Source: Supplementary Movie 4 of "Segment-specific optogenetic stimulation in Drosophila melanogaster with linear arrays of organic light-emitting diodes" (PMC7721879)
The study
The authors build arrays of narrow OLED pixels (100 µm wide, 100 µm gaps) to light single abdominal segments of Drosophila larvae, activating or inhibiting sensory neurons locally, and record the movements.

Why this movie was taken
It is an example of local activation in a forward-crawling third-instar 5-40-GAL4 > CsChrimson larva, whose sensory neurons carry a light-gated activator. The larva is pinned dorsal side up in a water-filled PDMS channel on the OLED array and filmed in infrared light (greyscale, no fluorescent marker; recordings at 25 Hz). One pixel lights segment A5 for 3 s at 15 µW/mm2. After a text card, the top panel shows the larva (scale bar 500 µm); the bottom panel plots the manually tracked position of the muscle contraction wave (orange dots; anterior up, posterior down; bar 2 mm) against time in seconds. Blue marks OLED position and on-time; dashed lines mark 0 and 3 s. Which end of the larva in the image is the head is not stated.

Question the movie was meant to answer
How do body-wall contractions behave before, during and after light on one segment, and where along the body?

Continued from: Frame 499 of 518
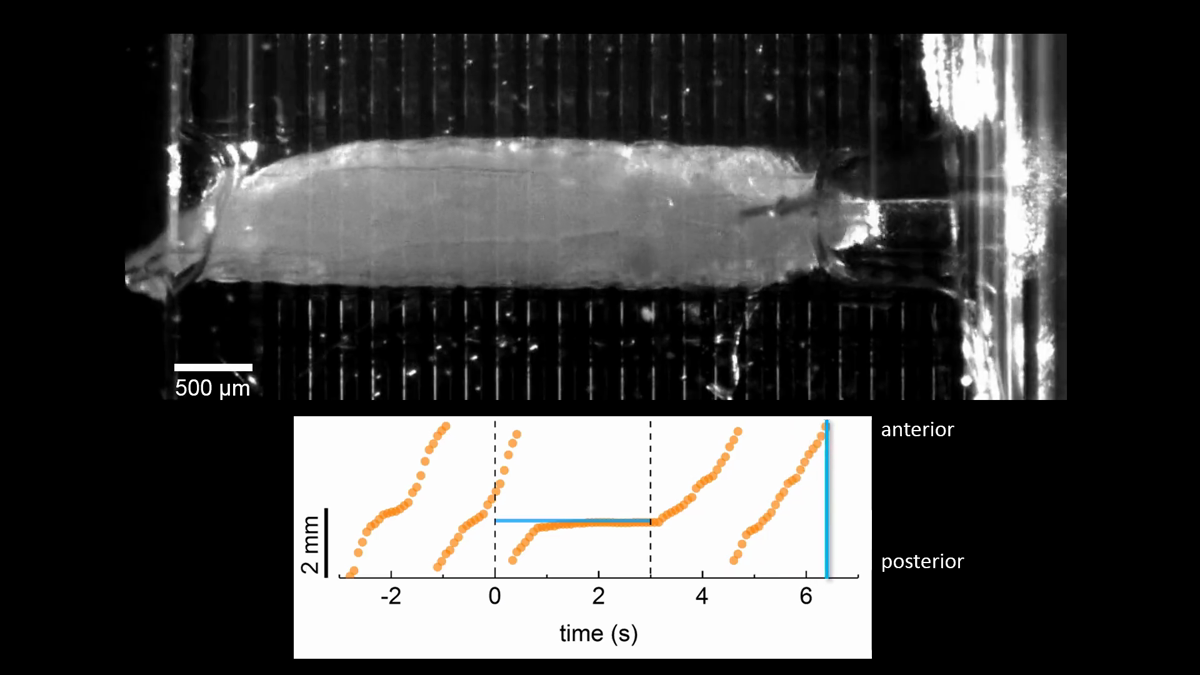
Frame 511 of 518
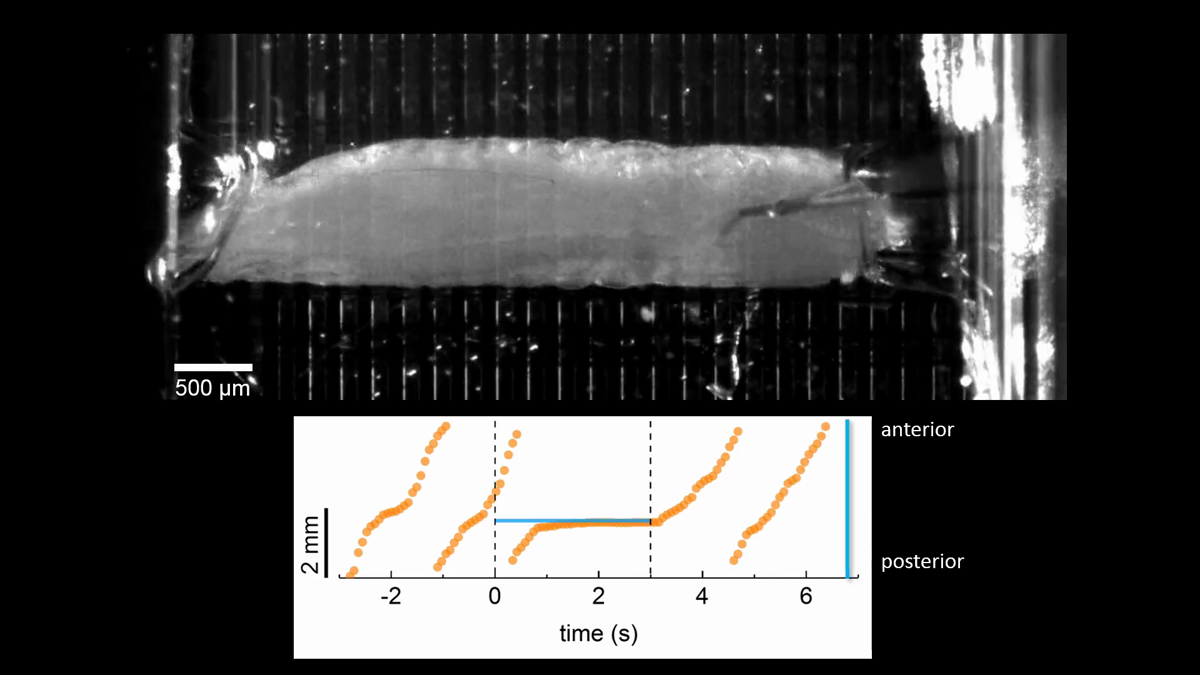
The fifth contraction wave leaves the tail and moves forward through the posterior segments, so this cycle is now supported by propagation as well as tail shortening, though it is still not tracked. The tail tissue draws in slightly further until about 6.5 s, then relaxes and refills by roughly 0.25–0.3 mm by 6.8 s. Over the same period, fine folds in the body wall shift forward toward mid-body, as expected if successive segments shorten while those behind them lengthen. Without light, the posterior segments again recruit promptly; whether this wave clears A5 is not yet shown.

The head holds its extension while the tail starts to relax, then withdraws by about 0.15 mm, mostly in the last 0.1 s. The same order occurred in the second and fourth cycles, again favouring backward shift of contents and tension through the body, although active head retraction is possible. This recurring late withdrawal contrasts with the early one under light, which came while the tail was still shortening.

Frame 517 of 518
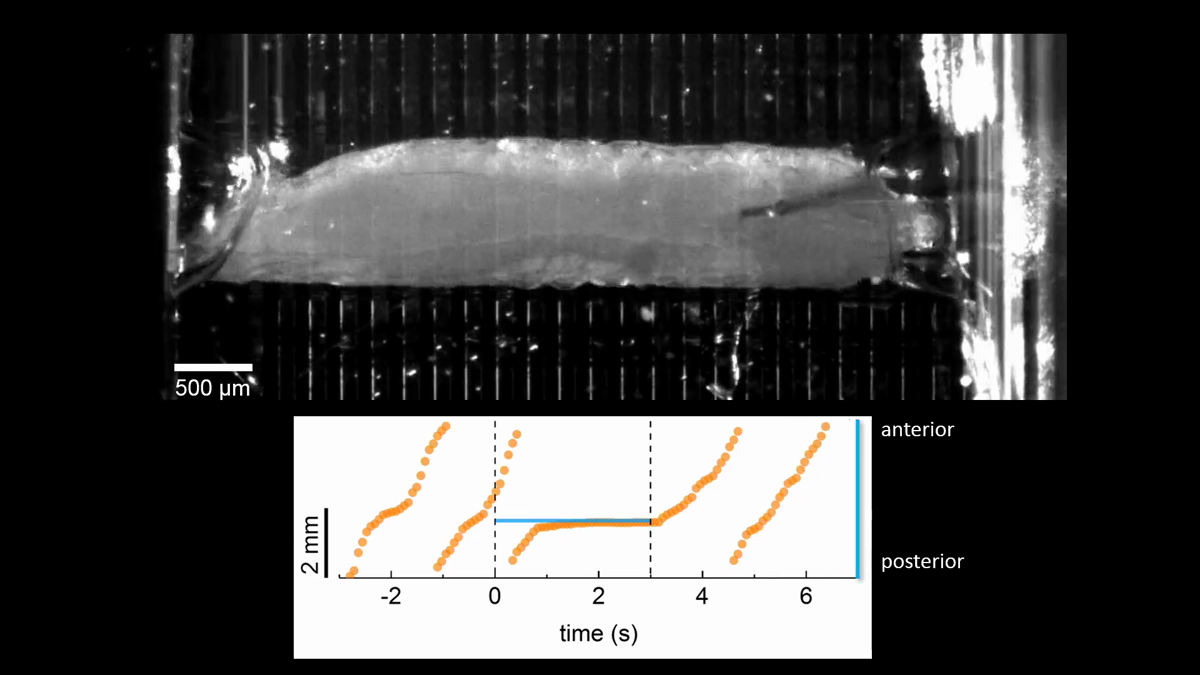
The fifth contraction wave reaches mid-body while the tail muscles relax behind it. Folds in the body wall gather about 2 mm ahead of the tail, near A5 and slightly closer to the head than before. This wave is untracked and the recording stops at about 7 s, so its passage through A5 is not confirmed. Its arrival here roughly 0.9 s after tail onset matches the fourth cycle and suggests normal recruitment.

The tail refills by about 0.2 mm in two quick steps, and the head withdraws by about 0.1 mm with them. This repeats the paired movement of earlier cycles, again favouring backward shift of contents and tension, with some elastic recoil or slipping at the pin.

Across the movie, only the wave arriving at A5 during light stalled, and it stalled there; a contraction already ahead continued and the rhythm recovered. Probably A5 sensory input gates recruitment of the next segment, but one trial cannot identify the sensory class or circuit.

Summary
A Drosophila larva crawls by recruiting body-wall muscles segment by segment from tail to head, through central circuits shaped by sensory feedback. In this pinned animal, two unlit waves ran from about −2.8 to −0.95 s and −1.1 to 0.4 s, both slowing near A5 without stopping. The tail began each new cycle about 0.4–0.5 s before the previous wave reached the head. Head and tail often moved together, but the head end usually turned forward first, so fluid pushed from the tail cannot be what starts its advance.

Light on A5 from 0 to 3 s, which should depolarise its CsChrimson-expressing sensory neurons, spared the second wave, already further forward. A third wave started at about 0.3 s, slowed to a near-stop just behind A5 from 0.85 s, and resumed from there at about 3.15 s, finishing near 4.7 s. A fourth wave ran from 4.6 to 6.4 s without stopping. A fifth, untracked, reached mid-body by 7 s. Probably the false sensory signal inhibited recruitment of the next segment or held A5 contracted.

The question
The movie answers the question clearly for this animal, but only partly in general. Before light, contractions cross A5 with a delay (frames 225–303). During light, the wave already ahead of A5 finishes at the head, and the next starts normally but stalls just behind A5 (frames 309–347), staying there until after light-off (frame 407). Afterwards it resumes, and the following wave crosses A5 (frames 419–499). The effect is thus local, reversible and confined to passage. The stall rests on the manually tracked trace, supported by margin folds that stop near A5 and a tail that stays largely drawn in until light-off. In the paper's control movie, a driver-only larva keeps moving under whole-body light at the same power and is labelled as not responding, so light itself is an unlikely cause. A single trial still cannot exclude chance. Nor can it separate central inhibition from sustained contraction at A5: whole-body light contracts the whole body in this genotype. It does show that the wave's place can be held for about 2 s, as when motor neurons at its front are silenced (PMC3247229).

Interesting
First, no new tracked wave started during the stall; the next began only as the held wave neared the head. Initiation may depend on the previous wave's progress, or A5 input may suppress it. I am moderately unsure between these. Lighting A5 at different wave phases, while imaging calcium in posterior motor neurons, would separate them.

Second, the tail lengthened by about 0.2 mm by 1.8 s and shortened again by about 0.3 mm by 2.7 s while the wave was held, mostly just behind A5. The neck tended to move the opposite way, which argues against a simple shift of body contents and favours fluctuating motor drive, perhaps repeated attempts to pass. The movement is clear, its cause uncertain; muscle calcium imaging or electromyography during the stall would test it.

Third, the head tip alone withdrew about 0.4 s into the light, while the neck stayed forward and the tail was still shortening. It may be a sensory-evoked response, or the second wave's contraction arriving: the tip was also held in as the third wave finished, but not as the first and fourth did. My confidence in a sensory response is low; repeated trials, retinal-free controls and light on other segments would test it.

